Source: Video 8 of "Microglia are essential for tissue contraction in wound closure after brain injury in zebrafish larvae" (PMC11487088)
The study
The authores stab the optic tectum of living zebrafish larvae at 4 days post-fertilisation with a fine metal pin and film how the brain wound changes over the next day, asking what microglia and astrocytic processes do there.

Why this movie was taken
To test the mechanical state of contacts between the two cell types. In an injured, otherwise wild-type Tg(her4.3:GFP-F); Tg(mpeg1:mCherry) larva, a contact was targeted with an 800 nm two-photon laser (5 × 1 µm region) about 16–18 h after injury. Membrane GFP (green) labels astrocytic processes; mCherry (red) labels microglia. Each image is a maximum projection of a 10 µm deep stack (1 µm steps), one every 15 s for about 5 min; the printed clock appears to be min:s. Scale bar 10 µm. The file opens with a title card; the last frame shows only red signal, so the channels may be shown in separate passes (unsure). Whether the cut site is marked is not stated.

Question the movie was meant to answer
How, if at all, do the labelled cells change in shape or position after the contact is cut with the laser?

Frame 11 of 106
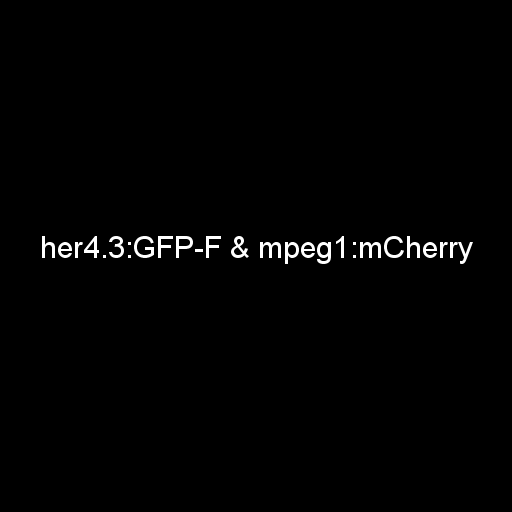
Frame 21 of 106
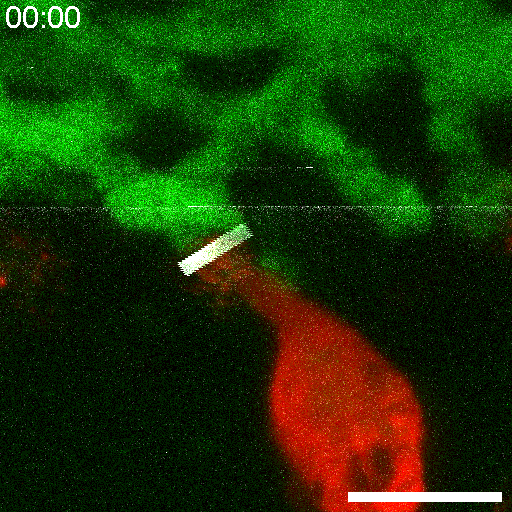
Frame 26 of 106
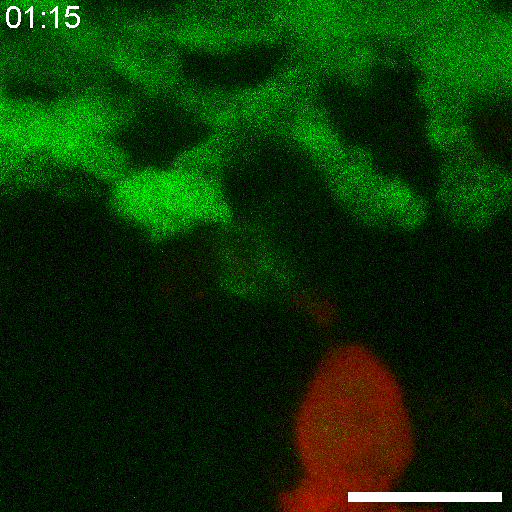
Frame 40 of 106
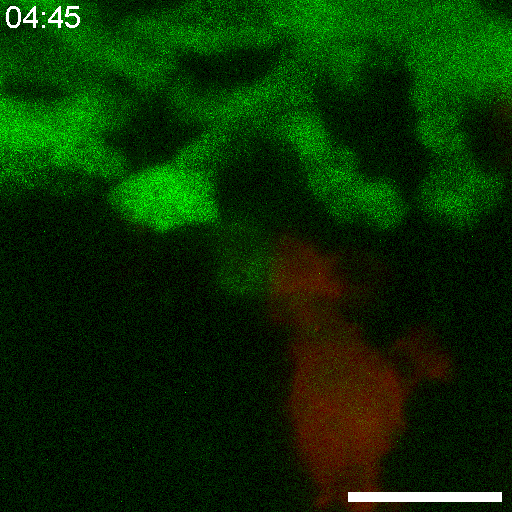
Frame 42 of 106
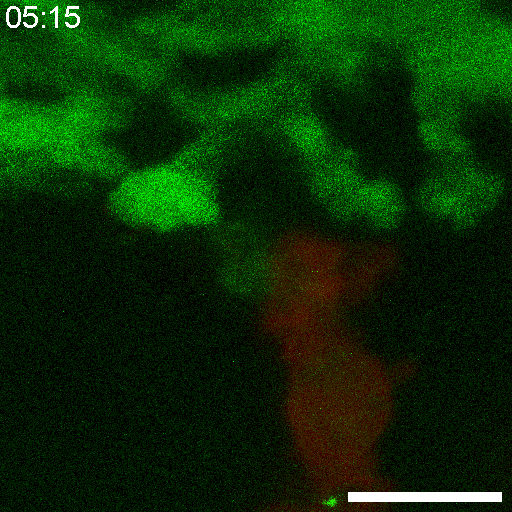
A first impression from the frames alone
Strongly unequal response: microglia springs back, astrocytic bulge barely moves. Seen: the microglial front lies about 8.6 µm from the target by 0:15 and slips about 1.4 µm further by 0:45, while the bulge moves about 0.15 µm in the same first interval, like distant meshwork. Established: both sides of a contact bear equal and opposite force. Inference: the contact was probably under tension, with the astrocytic network stiffer or better anchored through its struts, so the microglia may pull on a near-rigid scaffold. Laser-triggered contraction or destruction of the arm could exaggerate the difference.

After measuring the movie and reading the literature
Cut microglia snap back; astrocyte mesh barely moves
When a laser cuts the contact between one microglial cell and the astrocyte mesh in a wounded fish brain, the microglial arm is gone within 15 seconds while the mesh hardly moves, as the source paper already reports, but this does not show that the mesh is stiff.

What is missing comes first: no unattached microglial arm was cut, and no stiffness was measured, so the first reader's stiff-scaffold reading is untested.

The unequal response itself is real in 1 of 1 contact here. During the cut a tapering microglial arm reaches the target; fifteen seconds later it is gone and the nearest part of the connected cell lies 7.8-8.5 µm away, slipping a further 1.25-1.45 µm by 0:45. The soma keeps three quarters of its brightness while the arm region falls to near background, so exposure is not the explanation, and the near soma edge moves too. The astrocytic bulge moves about 0.13 µm, at most 0.4 µm with other windows, indistinguishable from its surroundings.

Tension is plausible, mainly because the paper counts 6/6 recoiling microglia and a strong reduction in 3/3 under blebbistatin. But displacement is not stiffness: drag, stored stretch, geometry and active contraction all enter, and blebbistatin would also block active withdrawal. Some apparent recoil may be loss of material: a red-containing object stays at the cut, and a faint strand marks the old arm path, along which red brightens again from 1:00.

The mesh is not near-rigid. By 5:15 the bulge edge retracts 0.8-1.2 µm and untargeted right fingers shift 1.3-2.3 µm, while the far-left mesh moves about 0.2 µm. This gradient excludes rigid in-plane drift but not tilt. It is one movie; the paper's homotypic cuts, n = 8 and near zero, argue that the slow response does depend on microglial contact.

V9, the one other cut movie opened, repeats the direction: the front is 3.3-4.3 µm away just after the cut and the astrocytic tip at the contact moves 0.13 µm or less. Against the reading, other parts of its mesh move 0.4-1.0 µm within two frames, and red is saturated before the cut and drops three- to five-fold at it, including in uncut objects. A tapering strand still points to the contact.

The core finding is not new. The source paper uses this movie in Figure 6, plots both partners, draws the astrocyte as 'static' at 15 s, and offers the meshwork arrangement as the reason for the slower side. Reviewers raised active withdrawal. The small leftover lead, a field-wide late shift of the mesh, could be tested by mapping displacement against distance from the cut in all ten astrocyte cases and in uncut controls.

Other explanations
(a) Damage-triggered active withdrawal of a severed arm, about 25% as main cause. For: the soma edge moves too; raised by reviewers; blebbistatin reduction fits equally. Against: the authors' speed argument; the 15 s interval here cannot separate them. (b) Arm destroyed, drained or bleached rather than moved: about 40% that it contributes, about 10% sole cause. For: red-containing object left at the cut and strand on the old path; in V9 a tapering strand still points to the contact and fades over seconds. Against: soma edge shift, and further slip by 0:45. (c) Display or exposure change: minor in V8 (soma to 75%); serious in V9 (uncut neighbour saturated 254 to 83, another object 193 to 39 in one frame). (d) Drift: rigid in-plane shift is excluded for the late mesh motion because it is graded (about 3-4 px left, 20-36 px right); tilt or out-of-plane motion is not excluded.

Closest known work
PMC11487088 (source, opened): nearest; same movie, same asymmetry, same tension inference and a meshwork explanation. Left as new: only the wording 'near-rigid, strut-anchored scaffold', which is not supported. PMC4585148 (Bollmann 2015, passages opened): nearest other paper opened; cultured microglia pull harder on stiffer substrates up to a plateau; no astrocytes, no cutting. PMC10366990 (Drosophila recoil protocol; opened but search words gave no passage, abstract only): tissue under tension recoils when cut; different tissue. PMC6863396 (rear retraction; abstract only): retraction can be actively controlled. Liu et al. 2016 known only through the source text.

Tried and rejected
Brightness drop alone as cause of the lost arm: rejected in V8 (soma 0.75×, arm about 0.02-0.03×). First mesh map hit its 30 px search limit at lower right and printed clock text lay in the field, so it was rerun with a 45 px limit, clock masked, two window sizes, backward check and edge positions: the gradient held (fingertip closes within 0-5 px backward; the 'finger' point fails closure by up to about 20 px in the small window and is weak; the bulge-centre point misses by up to 7 px). Late fingertip edges moved 350 to 330 and 427 to 400 px, bulge edge 236 to 218 px, so the excess over the bulge is modest. V9 rejected as a quantitative test: soma region about 83% saturated before the cut, red drop everywhere at the cut, and parts of the green mesh moved early, some reaching the 15 px search limit. V5 (4 frames) and V6 (9 frames) too short and small to measure compliance. Literature searches found no other cutting of contacts between microglia and astrocytes.

